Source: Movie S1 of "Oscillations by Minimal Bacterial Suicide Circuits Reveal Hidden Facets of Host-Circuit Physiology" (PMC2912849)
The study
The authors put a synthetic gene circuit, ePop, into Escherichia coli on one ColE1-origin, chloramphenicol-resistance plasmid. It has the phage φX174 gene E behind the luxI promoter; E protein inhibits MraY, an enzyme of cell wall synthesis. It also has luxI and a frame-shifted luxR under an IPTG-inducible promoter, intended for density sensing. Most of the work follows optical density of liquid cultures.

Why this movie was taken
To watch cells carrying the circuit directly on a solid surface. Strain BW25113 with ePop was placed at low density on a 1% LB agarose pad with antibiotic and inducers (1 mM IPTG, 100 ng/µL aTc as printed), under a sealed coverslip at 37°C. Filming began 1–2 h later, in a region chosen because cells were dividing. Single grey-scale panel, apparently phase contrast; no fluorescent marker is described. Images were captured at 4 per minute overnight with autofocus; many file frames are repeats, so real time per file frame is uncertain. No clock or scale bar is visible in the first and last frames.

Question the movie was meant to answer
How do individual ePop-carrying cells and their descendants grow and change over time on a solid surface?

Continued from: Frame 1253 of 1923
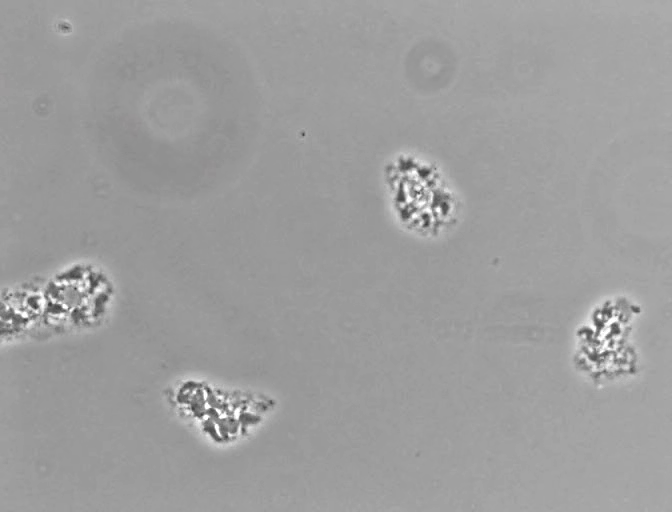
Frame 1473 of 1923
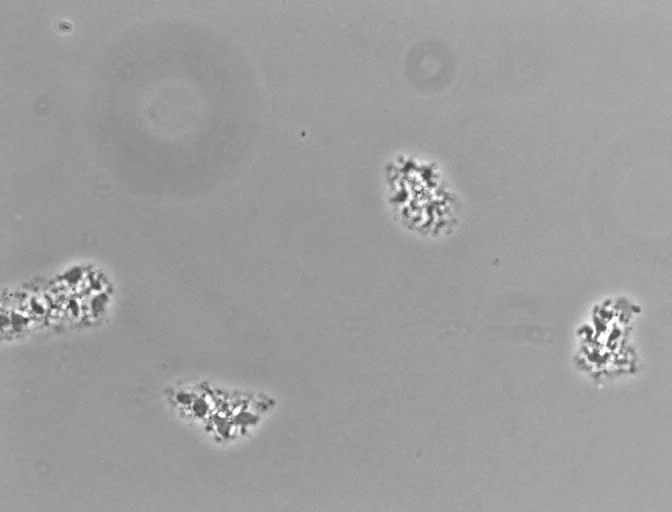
Lysis continues at a falling rate, with isolated losses through the whole interval. In the largest colony, two dense cells beside the pale interior body go first; then the body itself, stable until then, disappears within four file frames, leaving bright grains and a few dense cells in its place. Its membrane probably ruptured: without a continuous wall, a spheroplast-like body cannot resist osmotic stress for long, although a vesicle could collapse the same way.

In the lower colony, a broad, rounded body at the end opposite the projecting arm contracts to a compact dense cell; next a dense cell at the lower edge fades, and only later does the arched cell above break into grainy remnants, leaving two compact dense bodies at that end. The upper colony loses thick dense cells from its outer side and later from its lower side, but others remain dense at its top and left flank. The fourth colony changes less, keeping the smooth pale body beside its tip.

Losses are sparse late on, so the most lysis-prone cells have probably gone, leaving survivors that are low in E, non-growing, or already dead but intact. None visibly elongates or divides, so resistant escape mutants are not evident.

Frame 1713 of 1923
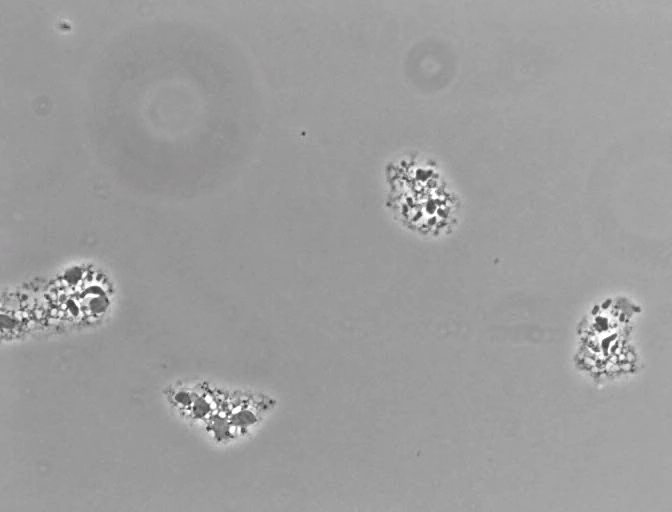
Survivors are still lysing, one or two at a time. Early in this interval, dense cells on the outer flanks of the upper and fourth colonies fade within a few frames to grainy remnants. In the largest colony, a dense curved cell away from the rounded end first rounds up into a dark ball, then loses its density in one step, as a cell without a shape-holding wall would. Later the dark cluster at the base of the fourth colony is lost just as abruptly, leaving rounded, bright-centred bodies, probably resealed membrane vesicles or emptied envelopes, and another dense body of the largest colony follows. The lower colony barely changes.

The survivors are increasingly misshapen. Broad, blocky or curved dense bodies stand out in the upper and fourth colonies, and an arched one lies against a wide, rounded body in the largest. Cells with damaged walls could swell and mould themselves around debris, as MraY inhibition would allow, though fused cells are possible and sharper focus exaggerates the contrast. Staggered losses fit uneven E levels or growth rates. No colony spreads and no rod visibly divides, so regrowth is still not evident.

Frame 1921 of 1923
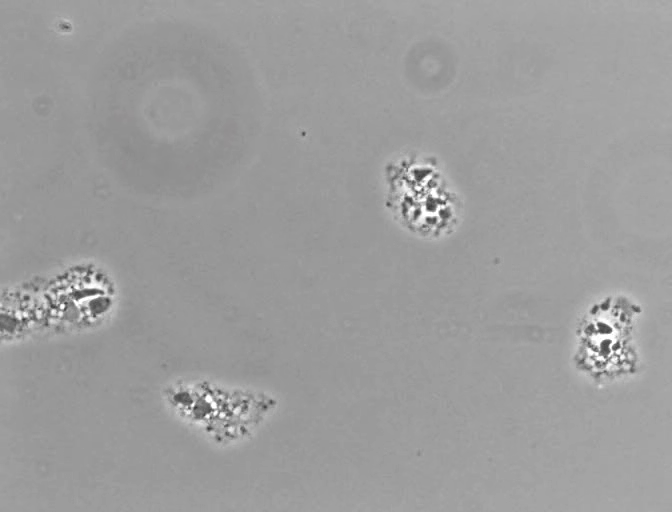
The remaining misshapen cells are still failing one at a time, each abruptly after a long stable period. In the largest colony, a dense cell turns within one short step into a wider, smooth, pale body that then persists, and near the end the dark body at the upper rim vanishes into grains. The lower colony, nearly static last time, loses its palest broad body past the midpoint and a larger dense one near the end. Sudden membrane rupture fits both losses. The pale body shows that one dense cell can produce such a form by losing or diluting its cytoplasm, so no further fusion is needed here.

Other survivors change shape: the arched cell straightens, and those in the upper and fourth colonies become blockier or more compact, as deformable, wall-poor cells might.

No rod divides and no colony spreads, so the movie ends without visible escape mutants. The first bursts came close together in all four colonies, but deaths have since been spread over most of the movie. A shared trigger followed by gradual, uneven E accumulation or growth arrest fits both; a switch that kills all cells at once does not. Without an E-free control, starvation's contribution stays open.

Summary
Each E. coli rod needs MraY to make the lipid-linked precursors of the wall that resists its turgor. ePop expresses E protein, which inhibits MraY, so E should stay harmless until wall supply falls below demand. From frame 1 to about frame 400, six cells founded four microcolonies and grew steadily, reaching about 30 cells by frame 269 and doubling in outline about every 100 frames at their fastest. Fresh septal joints buckled as cells elongated, packing the files together. Spreading then slowed, to about 200 frames per doubling by frame 505, and nearly stopped by about frame 550. The first cells burst at about frames 541–569, in all four colonies, some after a bulge near mid-cell. By frame 685 most rods had bulged, bent or widened without visible division; by frame 909 the largest colony held pale, spheroplast-like bodies several rod-widths across. Whole patches lysed from frame 909 to about 1350, then survivors went one or two at a time to frame 1921. That left grainy remnants and a few dense, misshapen bodies, with no visible regrowth. Wall failure through E is the likeliest cause, but the movie does not show E or MraY activity.

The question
The movie answers the descriptive question clearly. Descendants grow as ordinary rods into microcolonies (frames 1, 269, 473), slow and stop expanding, begin to bulge and burst (541–685), swell and lose shape (685–909), then mostly lyse at different times (909–1921), without visible escape mutants. Some cell fates are uncertain: focus drifts, crowded cells cannot all be traced, and the largest colony runs out of view.

It only partly addresses why they die. Bulging, swelling and lysis fit E-mediated MraY inhibition, but there is no E-free control or signal reporter. Onset close together in all four colonies would fit a pad-wide signal, gradual E build-up or shared depletion; deaths spread over most of the movie, and strong loss in a small colony, argue against a switch that kills every cell at once or depends on colony size alone. Real times remain uncertain.

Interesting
1. Colonies of different size slow together and then show their first bursts within about 30 file frames of one another. A shared clock, such as E accumulation, AHL in the pad or depletion, could explain this. The near-coincidence is clear, its cause unsure. Compare E-null ePop on the same pads, and fresh medium supplied by microfluidics.

2. After that common onset, neighbours often die in patches, while other cells survive for more than a thousand frames. Inherited differences in plasmid copy number or E level, local stress, or unequal growth could be responsible. I am confident of the asynchrony, not of the cause. Track lineages with a luxI-promoter reporter and a plasmid copy-number marker, and test whether sisters die together more often than unrelated neighbours.

3. Rods bulge near mid-cell before many lose their shape, some bodies become several rod-widths wide and persist, and dense bodies turn pale and smooth within four frames (near 1149 and 1825). They may be wall-deficient cells, fused cells or vesicles; I am fairly confident that walls are damaged. Test with a membrane dye, fluorescent D-amino acids, mixed cytoplasmic labels for fusion, and osmoprotection.

